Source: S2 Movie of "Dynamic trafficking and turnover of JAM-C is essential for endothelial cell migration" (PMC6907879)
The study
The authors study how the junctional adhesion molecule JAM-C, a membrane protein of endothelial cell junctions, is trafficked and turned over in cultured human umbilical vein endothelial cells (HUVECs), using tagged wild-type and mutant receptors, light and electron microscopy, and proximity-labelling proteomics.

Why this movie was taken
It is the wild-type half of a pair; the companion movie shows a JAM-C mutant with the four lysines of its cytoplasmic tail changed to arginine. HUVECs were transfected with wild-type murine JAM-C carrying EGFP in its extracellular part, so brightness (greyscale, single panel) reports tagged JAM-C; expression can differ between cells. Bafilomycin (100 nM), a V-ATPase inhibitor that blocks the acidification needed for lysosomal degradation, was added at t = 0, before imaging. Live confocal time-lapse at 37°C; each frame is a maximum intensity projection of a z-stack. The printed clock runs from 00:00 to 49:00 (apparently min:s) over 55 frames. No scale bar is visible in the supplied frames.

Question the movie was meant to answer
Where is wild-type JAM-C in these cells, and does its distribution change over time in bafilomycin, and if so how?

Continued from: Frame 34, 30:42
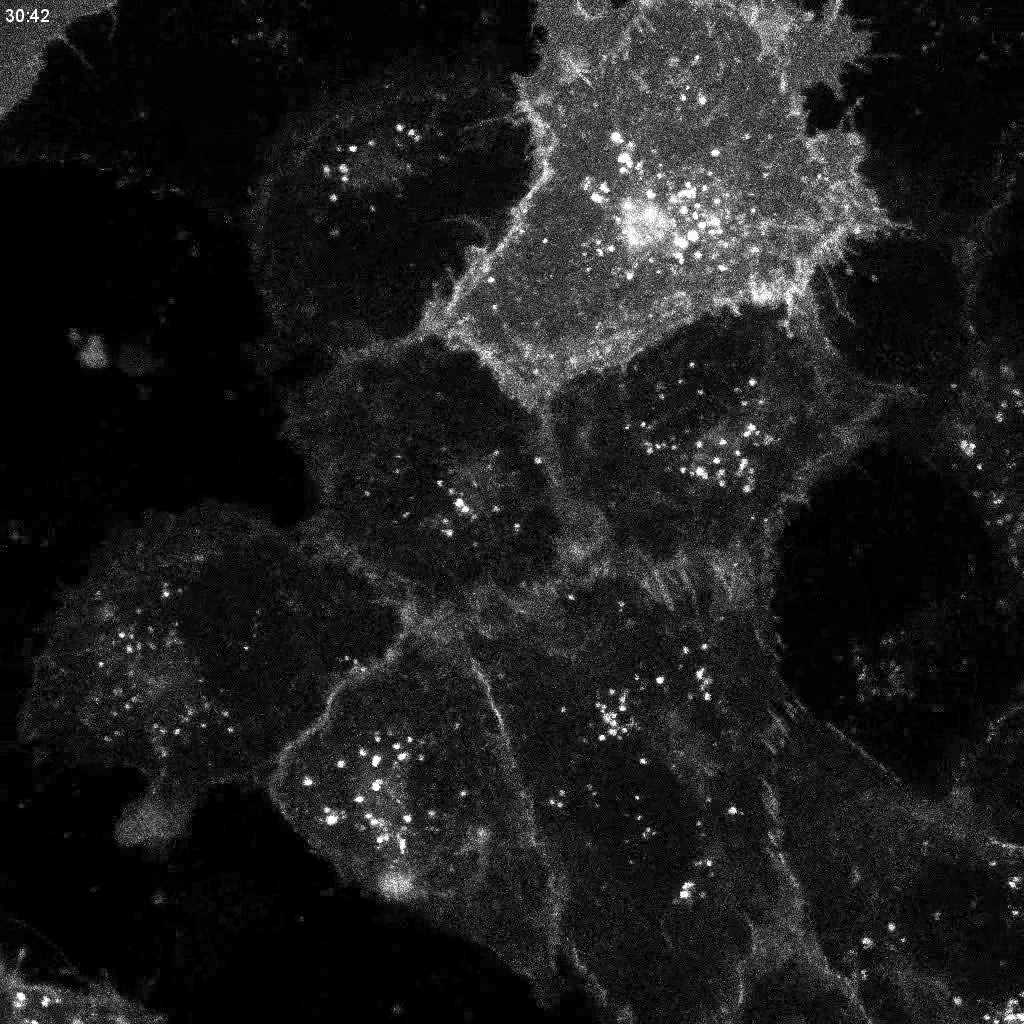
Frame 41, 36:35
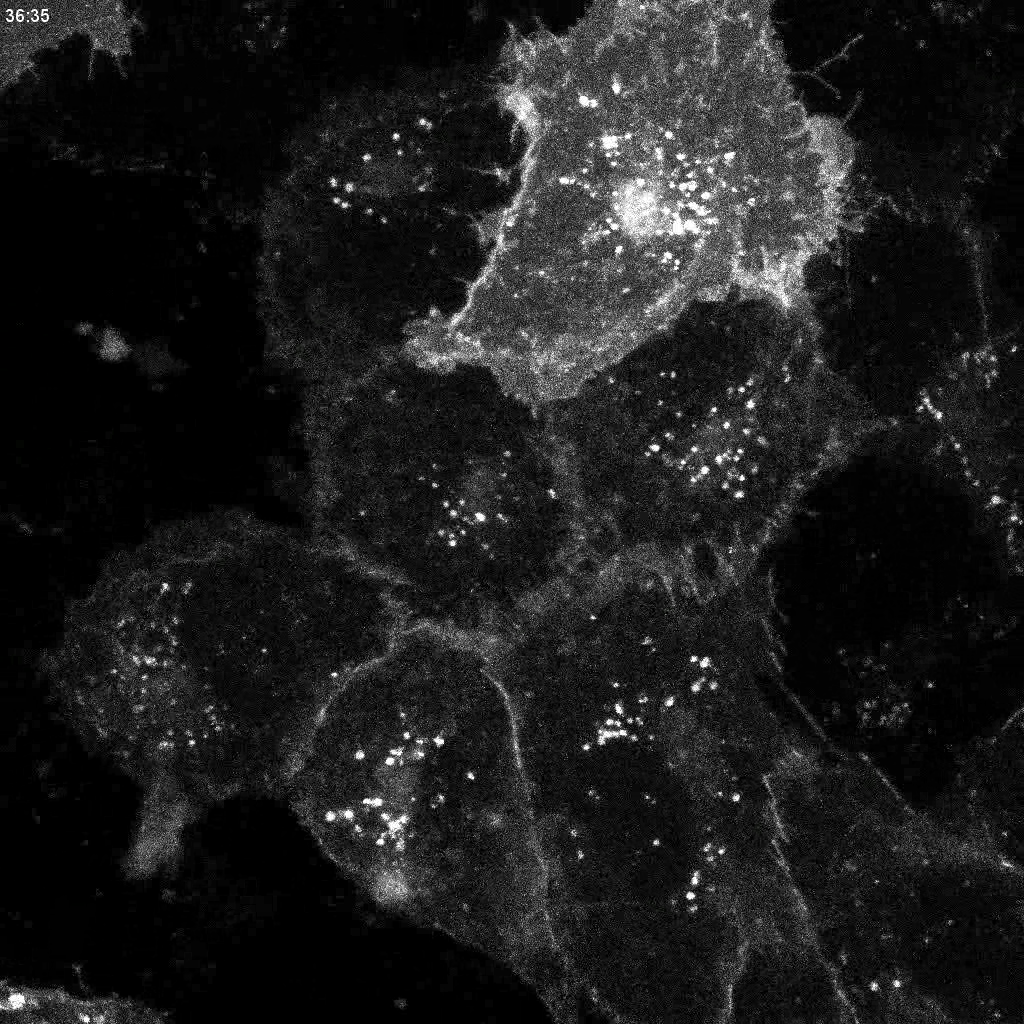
JAM-C-loaded vesicles are being rearranged into tighter groups and rows, growing somewhat brighter in the strongest expresser without a clear rise in number. There, the chain above the juxtanuclear patch breaks up and a compact bright clump stands by 36:35, while other puncta stay packed along the patch's right side. The lower cell's well-separated vesicles gather into short rows, so their earlier spread was not lasting. The large central cell's puncta briefly line up around 35:16–35:56, and those at the far right form a long file, probably on microtubules. Docking of late endosomes or lysosomes holding undegraded receptor fits best; fusion remains unproven.

JAM-C still marks the surface and borders, but one contact is opening: from about 33:58 a narrow dark slit separates the large central cell's right edge from a thin JAM-C line beside it, probably a small gap or locally retracted edge. The strongest expresser's upper-right lamella withdraws, leaving thin processes that are probably retraction fibres, then a rounded lamella bulges from its right flank. Its left corner ruffles by 33:19, then flattens. The lower cell's top rounds into an arch as its pointed junction broadens. The lower-left cell rounds up as its left margin withdraws, keeping its blunt process.

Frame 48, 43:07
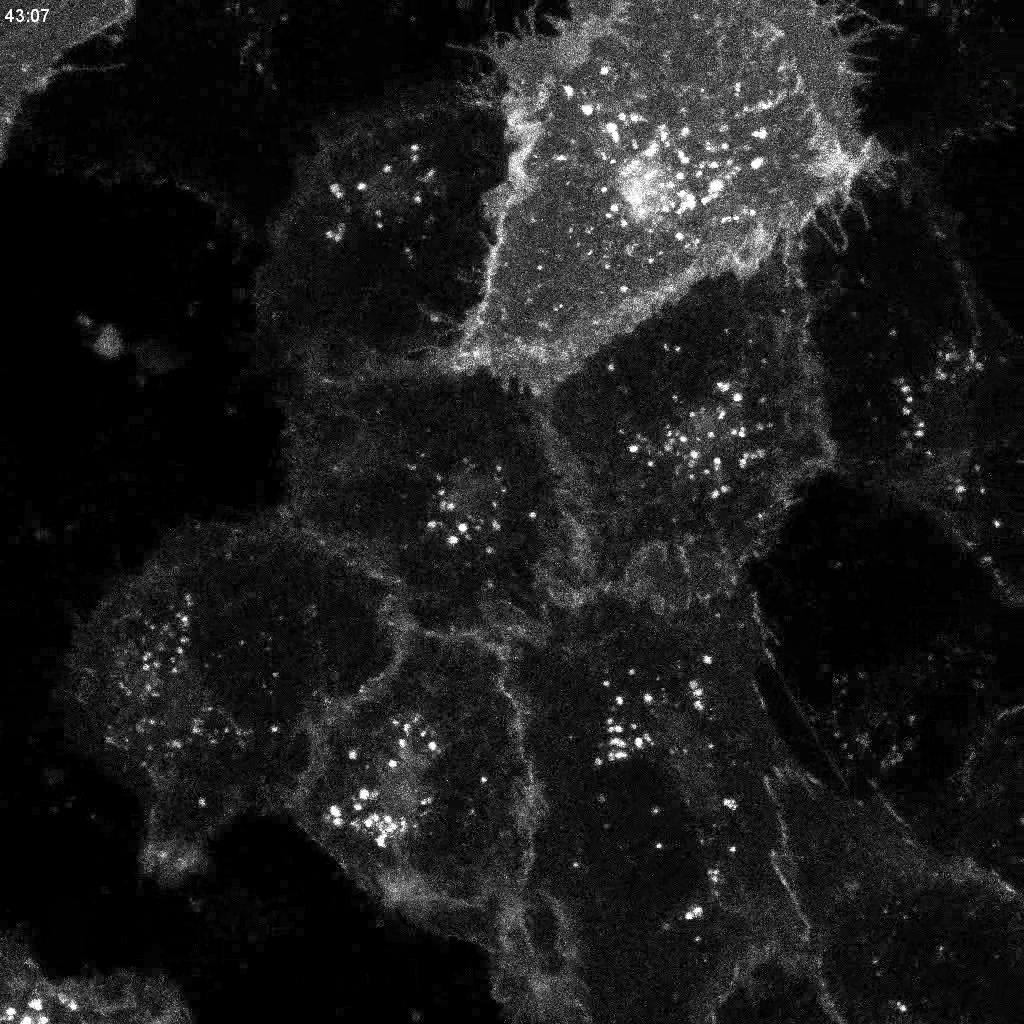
JAM-C-loaded vesicles are now dispersing in the strongest expresser while packing together in the lower cell. Puncta crowded along the juxtanuclear patch's right side loosen, look elongated near 40:30, then spread toward both flanks by 42:28–43:07. Short rows or tubules, or vesicles moving during exposure, would all look elongated. Opposite behaviour in two cells points to local motor-driven transport in both directions and reversible docking, rather than one-way flow to the Golgi region. The strongest expresser's puncta also keep a small gain in summed signal without a clear rise in number, which fits slow further retention, although spreading makes crowded vesicles easier to resolve.

JAM-C still marks the surface and borders. The strongest expresser's rounded right lamella turns spiky and collapses by 40:30, and a bright fold with looping processes forms there. Its left corner withdraws, and the right-hand neighbour's border straightens beneath it. The lower cell's smooth arch becomes angular and its sides wavy and wider, suggesting relaxed tension and more membrane overlap. The slit along the large central cell's right edge instead lengthens, spanned by a thin JAM-C-bearing line, so that one contact is locally parted while the others only remodel.

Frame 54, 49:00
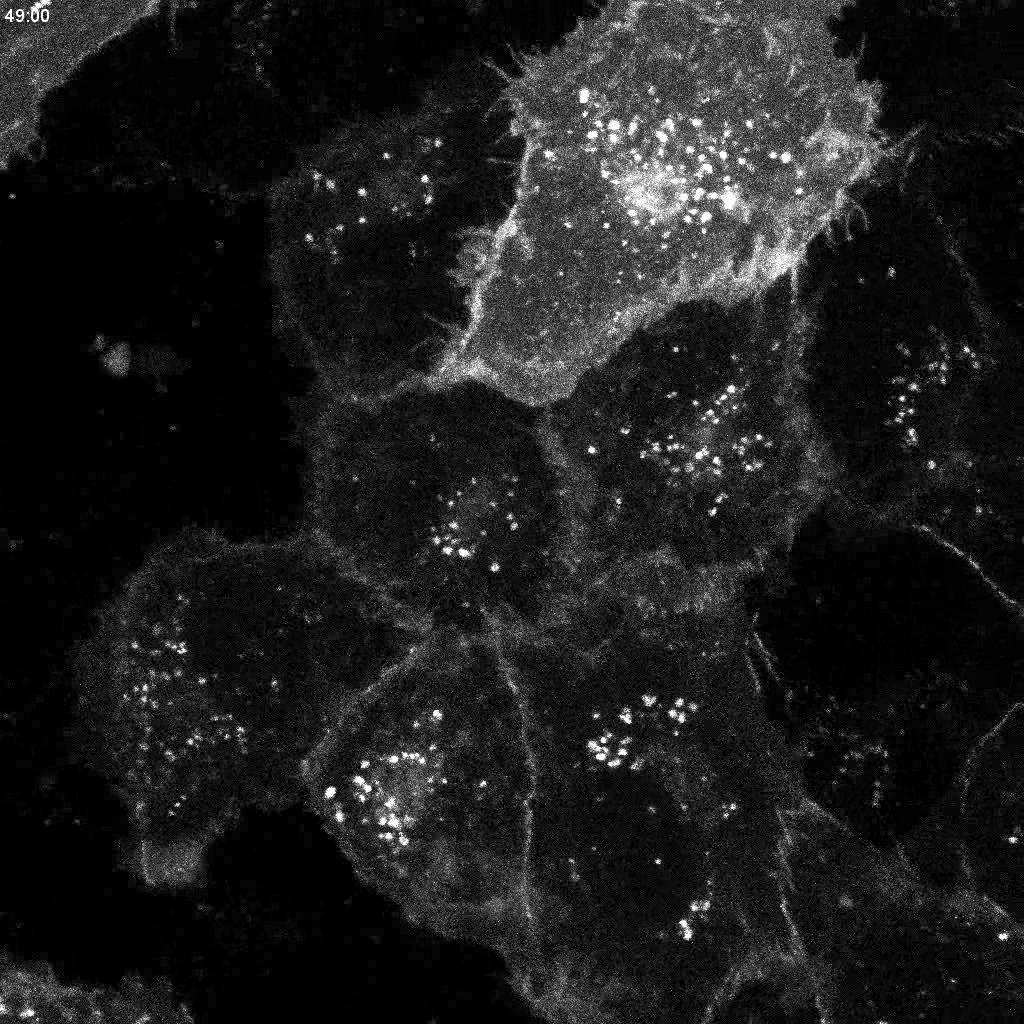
JAM-C-loaded vesicles keep regrouping, with no clear new rise in number. In the lower cell, the packed cluster loosens only partly: by 45:44 outlying puncta separate and curve around the perinuclear haze, while a dense group remains, so the packing was at least partly reversible docking. The large central cell gathers its short rows into tighter clumps. Around the strongest expresser's juxtanuclear patch, rounder puncta crowd above and to the right.

JAM-C still marks the surface and borders. The lower cell's wavy, wide left border straightens and narrows, though it stays broader than its thin right border, probably as tension returns and overlap shrinks. The slit at the large central cell's right edge closes along most of its length by 49:00, so that contact is largely restored. The strongest expresser's left corner forms a bright knot around 45:44 that soon disperses, while its narrow end rounds into a smooth lobe and ruffles build on both flanks.

Across the movie, the vesicular JAM-C signal roughly doubles or more in most measured cells, while the surface falls by only about a tenth. Unquenching may contribute, but a gain lasting to the end fits continued degradative turnover better. A lysine requirement needs the mutant comparison.

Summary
JAM-C in these endothelial cells cycles between the surface and internal membranes, and some is sent to acidic lysosomes for breakdown. Bafilomycin stops acidification, so receptor on that route should persist in vesicles. At 00:00, tagged JAM-C covers the plasma membrane, lines cell borders, and occupies a juxtanuclear patch (probably Golgi) and some perinuclear puncta. From 00:00 to 12:24, puncta brighten in several cells, although a step at 05:52 lifts the surface too and is probably partly optical; the large central cell gains most, between 07:50 and 12:24. By 16:59–26:08, many puncta are broader, probably late endosomes or lysosomes holding undegraded receptor. From 22:52 to 49:00, loaded vesicles cluster, form rows and disperse, as expected of microtubule transport and reversible docking, and their summed signal rises slowly by about another tenth to nearly half, without a clear rise in number in most cells. JAM-C stays on the surface and at borders throughout, while the cells keep ruffling and remodelling contacts. Two neighbours meet along a longer JAM-C-lined border as the strongest expresser's narrow end withdraws (by 12:24), and a narrow slit opens beside the large central cell around 33:58 and mostly closes by 49:00.

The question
Wild-type JAM-C is at cell borders, over the plasma membrane, in a juxtanuclear patch and in perinuclear vesicles. In bafilomycin its vesicular pool grows: summed puncta signal rises about 1.8- to 3-fold in the seven cells that could be followed, while the surface and border pools persist, falling by about a tenth or less, which could be bleaching. The movie answers the location and direction of change clearly, but the cause only partly. Accumulation of receptor that escapes degradation fits best, because the gain continues to the end, yet relief of acid quenching of the lumenal EGFP could contribute (EGFP pKa about 5.9, PMC4207750), and there is no untreated control or compartment marker. In the companion mutant movie, large scattered puncta appear but vanish cell by cell by about 26 minutes, leaving surface and border signal without the persistent perinuclear puncta seen here. That is consistent with tail lysines directing JAM-C to degradation, but it is one field with different cells and expression.

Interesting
1. Vesicles cluster and separate repeatedly, in opposite directions in different cells (36:35–49:00). This could mean locally controlled motors and reversible docking; lysosomes in other cells move both ways on microtubules (PMC9452499). I am fairly sure of the movement, but not of docking versus fusion. Test with LAMP1 and Rab7 markers, faster imaging and nocodazole.

2. Borders alternate between broad, fringed zones and thin lines; the lower cell's left border is a smooth line at 22:52, wide and wavy at 43:07, and narrower again at 49:00. Tension and membrane overlap may alternate, as with junction-associated intermittent lamellipodia in other endothelial work (PMC7815704). Confidence is moderate, because a projection hides overlap. Test with VE-cadherin and actin reporters and a ROCK or Arp2/3 inhibitor.

3. Vesicle load does not simply follow surface signal: the dim large central cell gains about 2.5-fold in puncta signal and has bright puncta at 36:35 and 49:00. Cells may differ in turnover, or dim cells may have degraded more receptor. Confidence is low, as expression history is unknown and the brightest puncta are partly saturated. Test by pulse-labelling surface JAM-C and measuring its uptake and loss in each cell.

